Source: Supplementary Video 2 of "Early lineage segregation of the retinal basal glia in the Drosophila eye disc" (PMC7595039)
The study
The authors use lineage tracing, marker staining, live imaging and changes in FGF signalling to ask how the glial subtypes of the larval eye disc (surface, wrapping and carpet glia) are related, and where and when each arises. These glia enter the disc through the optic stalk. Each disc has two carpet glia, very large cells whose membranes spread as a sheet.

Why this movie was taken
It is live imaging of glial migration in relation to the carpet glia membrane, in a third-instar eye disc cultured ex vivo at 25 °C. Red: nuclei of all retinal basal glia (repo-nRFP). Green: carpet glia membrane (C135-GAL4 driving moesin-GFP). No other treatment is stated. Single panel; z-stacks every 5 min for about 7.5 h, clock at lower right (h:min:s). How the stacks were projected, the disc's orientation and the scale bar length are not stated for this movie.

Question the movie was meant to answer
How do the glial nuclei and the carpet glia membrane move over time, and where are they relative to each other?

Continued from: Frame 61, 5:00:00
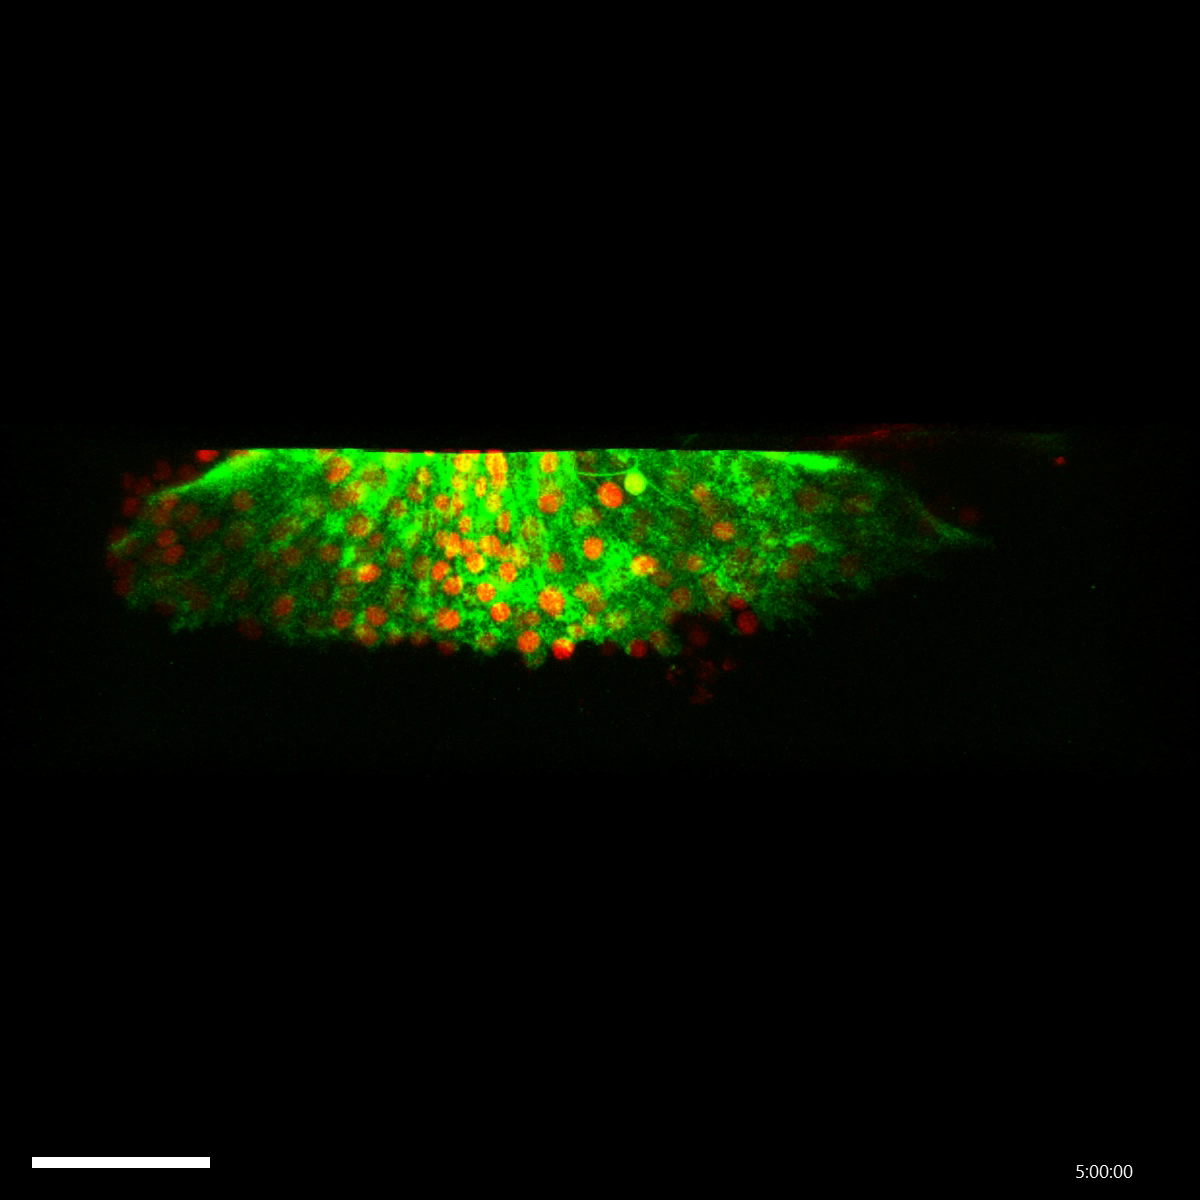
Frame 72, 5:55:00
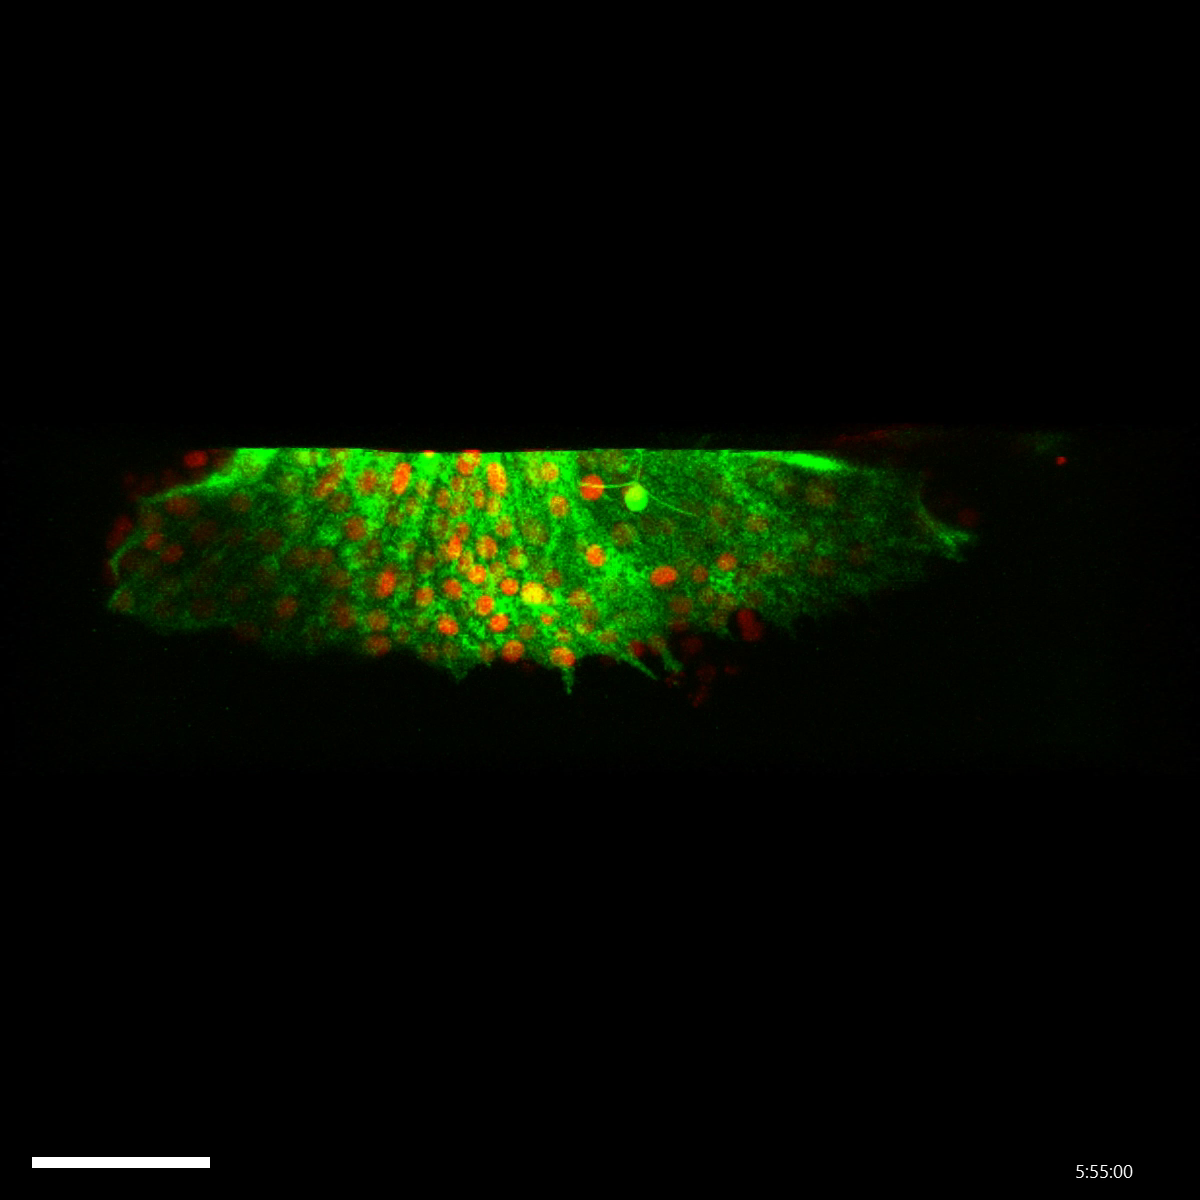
The carpet edge goes back to probing, so its smoother margin at 5:00 was only a pause. By 5:20 short processes project on both sides of the foremost nuclei; those on one side soon shrink, and a wedge forms there again by 5:55. A process beside the leading nucleus appears by 5:30, thins by 5:45, and is still extended at the end, outlasting several recent probes.

Moesin-GFP increasingly overlaps this leading nucleus, which gains only about a third of a diameter, suggesting the membrane again catches up with or passes it. Its partner also edges forward but slides sideways, widening the gap between them. The large nucleus that had slid toward the centre reverses, moves about one diameter back outward, mostly in the first 10 minutes, then stalls. Its travel is a to-and-fro rather than steady migration.

Behind the front, one compact, bright nucleus deforms and breaks into small fragments between about 5:45 and 5:55, probably a dying glial cell, although no death marker is present.

At one flank the membrane tip extends slightly until 5:20, then withdraws by over a diameter. Both flanks end with concave, moesin-GFP-rich borders between pointed corners, perhaps contractile edges held at local attachments, although tension was not measured.

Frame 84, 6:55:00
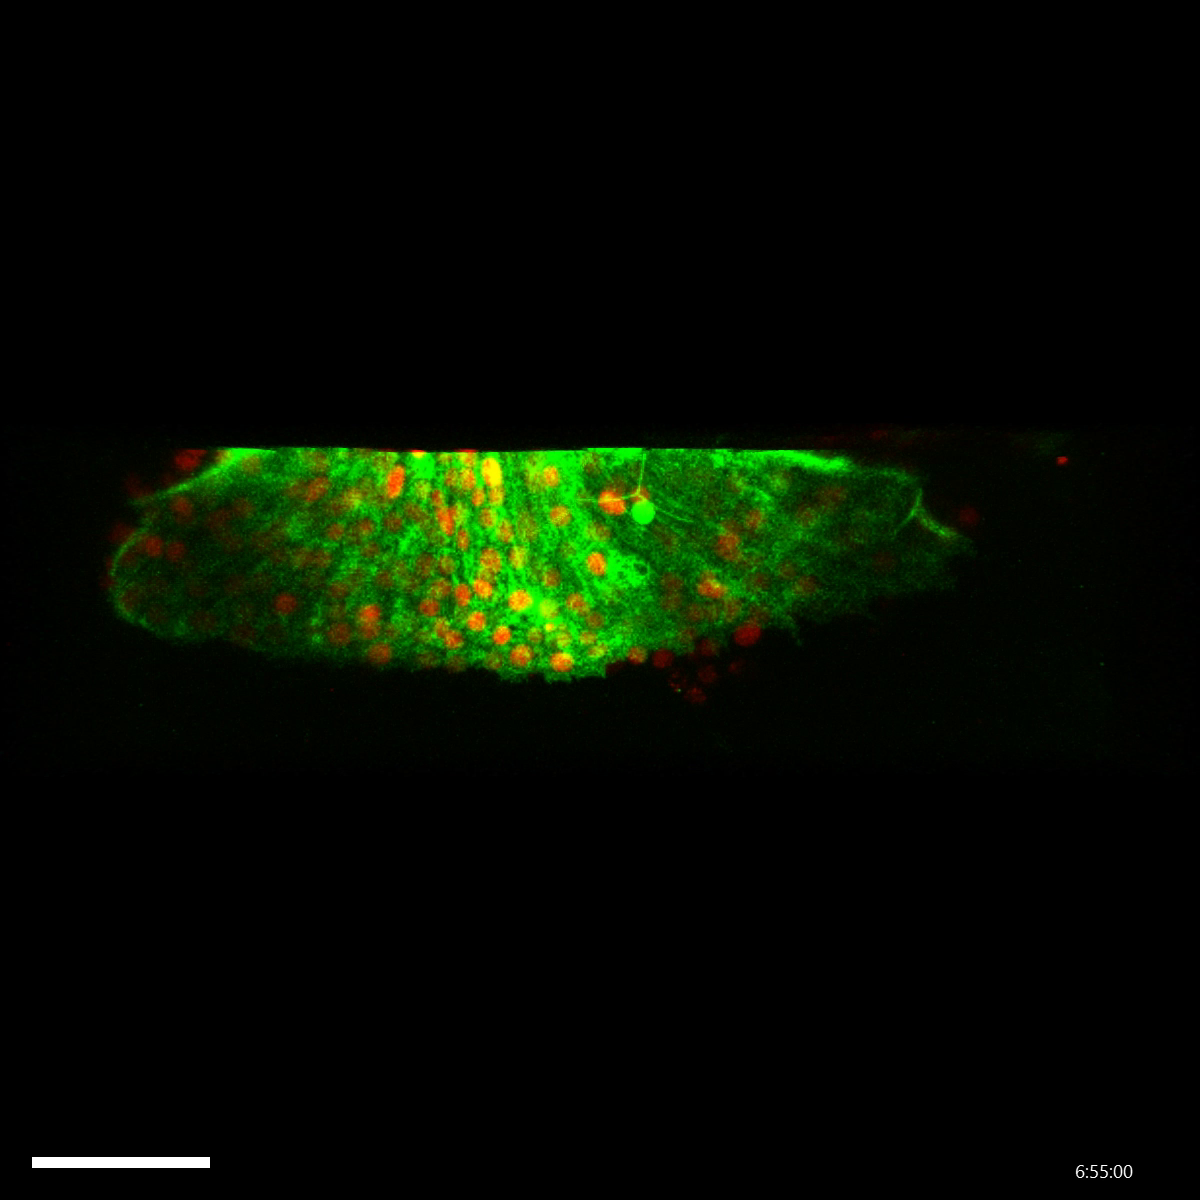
The carpet edge converts its probes into a broader lamella, gaining ground over the foremost nuclei rather than pulling them along. The oblique process disappears by 6:05 and the one beside the leading nucleus by 6:15. Short replacements arise nearby and collapse, while membrane fills in between their bases. By 6:55 a smoother moesin-GFP margin lies about half a nuclear diameter farther forward, ahead of a leading nucleus that shifted only about a quarter. Next to it, however, a row of nuclei still lies at or beyond the edge, so neither leads everywhere.

The large nucleus that has gone back and forth barely moves until about 6:30, then travels nearly two diameters outward while its neighbours shift less, passing its earlier outermost position. Elsewhere in the interior another glial cell divides, with repo-nRFP dispersed from about 6:10 and two small nuclei by 6:30. The fragments of the broken nucleus remain near the front.

Both labels dim until about 6:15 and then brighten together across the field, so the stronger moesin-GFP late in the hour does not report new actin.

One flank's concave border rounds outward and loses its pointed corner, so the contractile, anchored edge I proposed was at most temporary there; the opposite flank remains concave.

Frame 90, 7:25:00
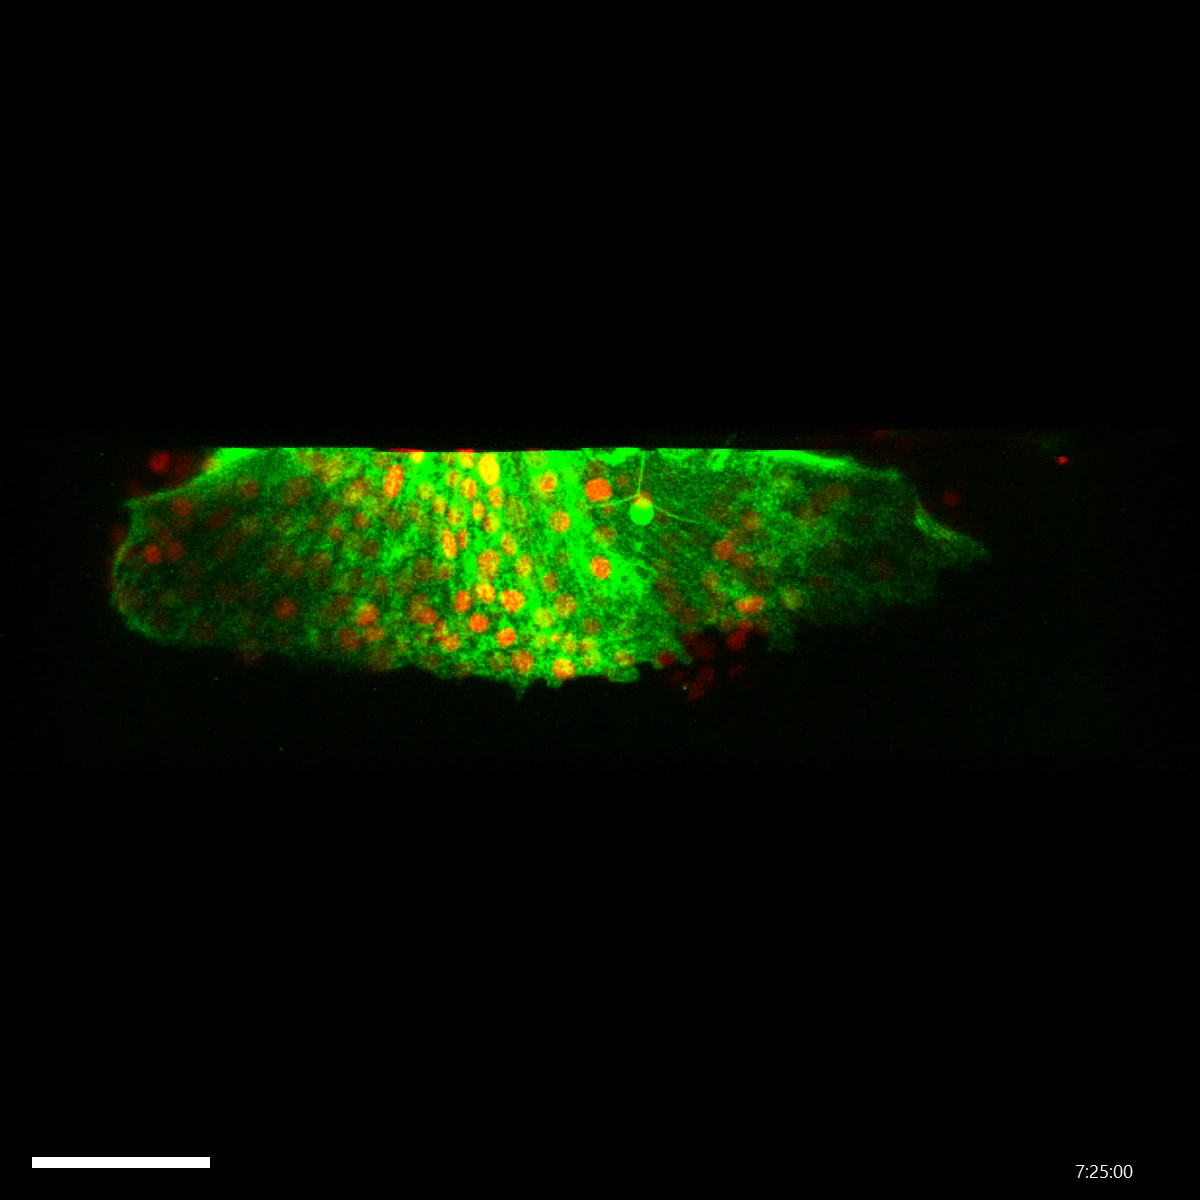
The carpet edge keeps cycling through brief probes as it broadens, ending the film still dynamic. Beside the leading nucleus, a process emerges at 7:00, peaks with a hooked tip at 7:10 and is almost gone by 7:20. On its other side, a spike present at 7:10 withdraws, then another grows from nearly the same place by 7:25, suggesting repeated actin assembly at a local hotspot. The leading nuclei advance only about a third of a diameter.

The more lasting change is sideways: a moesin-GFP lobe spreads over one nucleus in the row beyond the edge and reaches among its neighbours. This again fits carpet membrane catching up with other glia. Several dim repo-nRFP bodies remain outside, but some are granular and lie where fragments have sat since the start, so they may be dead cells rather than glia waiting to be covered.

The large wandering nucleus continues outward by nearly two more diameters, mostly by 7:10–7:15, while close neighbours move less. Two more interior glia divide, their repo-nRFP dispersing around 7:00–7:10 and small nuclei reforming by 7:15–7:25. At one flank, the membrane tip extends over half a diameter. Overlap still cannot distinguish glia above the carpet from those below.

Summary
Retinal basal glia spread along the basal side of the eye disc as a crowded field, over which the carpet glia extend an actin-rich sheet. At 0:00 a loose row of nuclei lay at or beyond the main moesin-GFP edge, with slender processes ahead. These processes grew and collapsed within tens of minutes, and most of the long ones were withdrawn by 2:00. Most new processes were also brief, so they probably explore rather than tow glia.

Net advance was slow. The foremost nuclei gained about three diameters by 7:25, with membrane and nuclei advancing together over a broad stretch from 3:00 to 4:00. A nucleus-like spot outside the field stayed nearly in place, arguing against drift of the whole disc. The membrane-covered area in view grew by about half by 5:25, partly by lamella filling the bays between probes. After 6:00 the margin broadened further, while a few nuclei still lay outside.

Some interior glia moved faster than the front. One large nucleus went two diameters outward from 2:00 to 3:00, slid back toward the dense centre by 4:55, then went outward again by 7:25. At least eight glia divided inside the field, one of them beyond the carpet edge, and one nucleus broke up near 5:50.

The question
The movie answers this partly. Most glial nuclei creep with a slowly advancing field, a few move individually and even reverse, and the carpet membrane spreads as a sheet with a restless edge. Several nuclei lie beyond the membrane early (0:00, 2:00). Moesin-GFP overlaps the two foremost by 3:00, though this overlap comes and goes until about 5:20, and by 7:25 it covers most of the front, apart from one cluster and some nuclei at a flank. The sheet therefore tends to catch up with glia already present, and neither leads everywhere. Some dim bodies in that cluster may be dead cells. The movie does not show whether nuclei lie above or below the sheet, which nuclei belong to carpet glia, or whether membrane guides migration. Glia beyond the edge could also have thin or unlabelled membrane ahead of them.

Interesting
1. A round, moesin-GFP-bright body enters from the rear from about 3:00. Thin processes are visible by about 4:00; they meet near the body and last until 7:25, unlike the short-lived carpet probes. A repo-nRFP nucleus first overlaps it but is largely separate by 6:05. It could be a neuron or another C135-GAL4-expressing cell; a hemocyte or dying cell seems less likely. Neuronal, hemocyte and caspase markers, with depth sections, would test this.

2. Dense membrane meets dimmer membrane along a boundary leading toward the notch where nuclei remain uncovered. The two carpet glia each cover half of the eye field [PMC6449730] and hardly overlap [PMC5042436], so this might be their seam, or only a fold. My confidence is low. Labelling each carpet cell differently, with septate junction staining, would distinguish these.

3. Central nuclei become more elongated. About 15% are clearly elongated in the first half hour and about 30% in the last, and the share of elongated nuclei aligned rear to front rises from about half to four fifths. Glia may be squeezing along axon bundles or under sheet tension. The trend is fairly clear, the cause is not. Axon co-labelling, shape tracking against speed, and laser cuts of the sheet would test it.

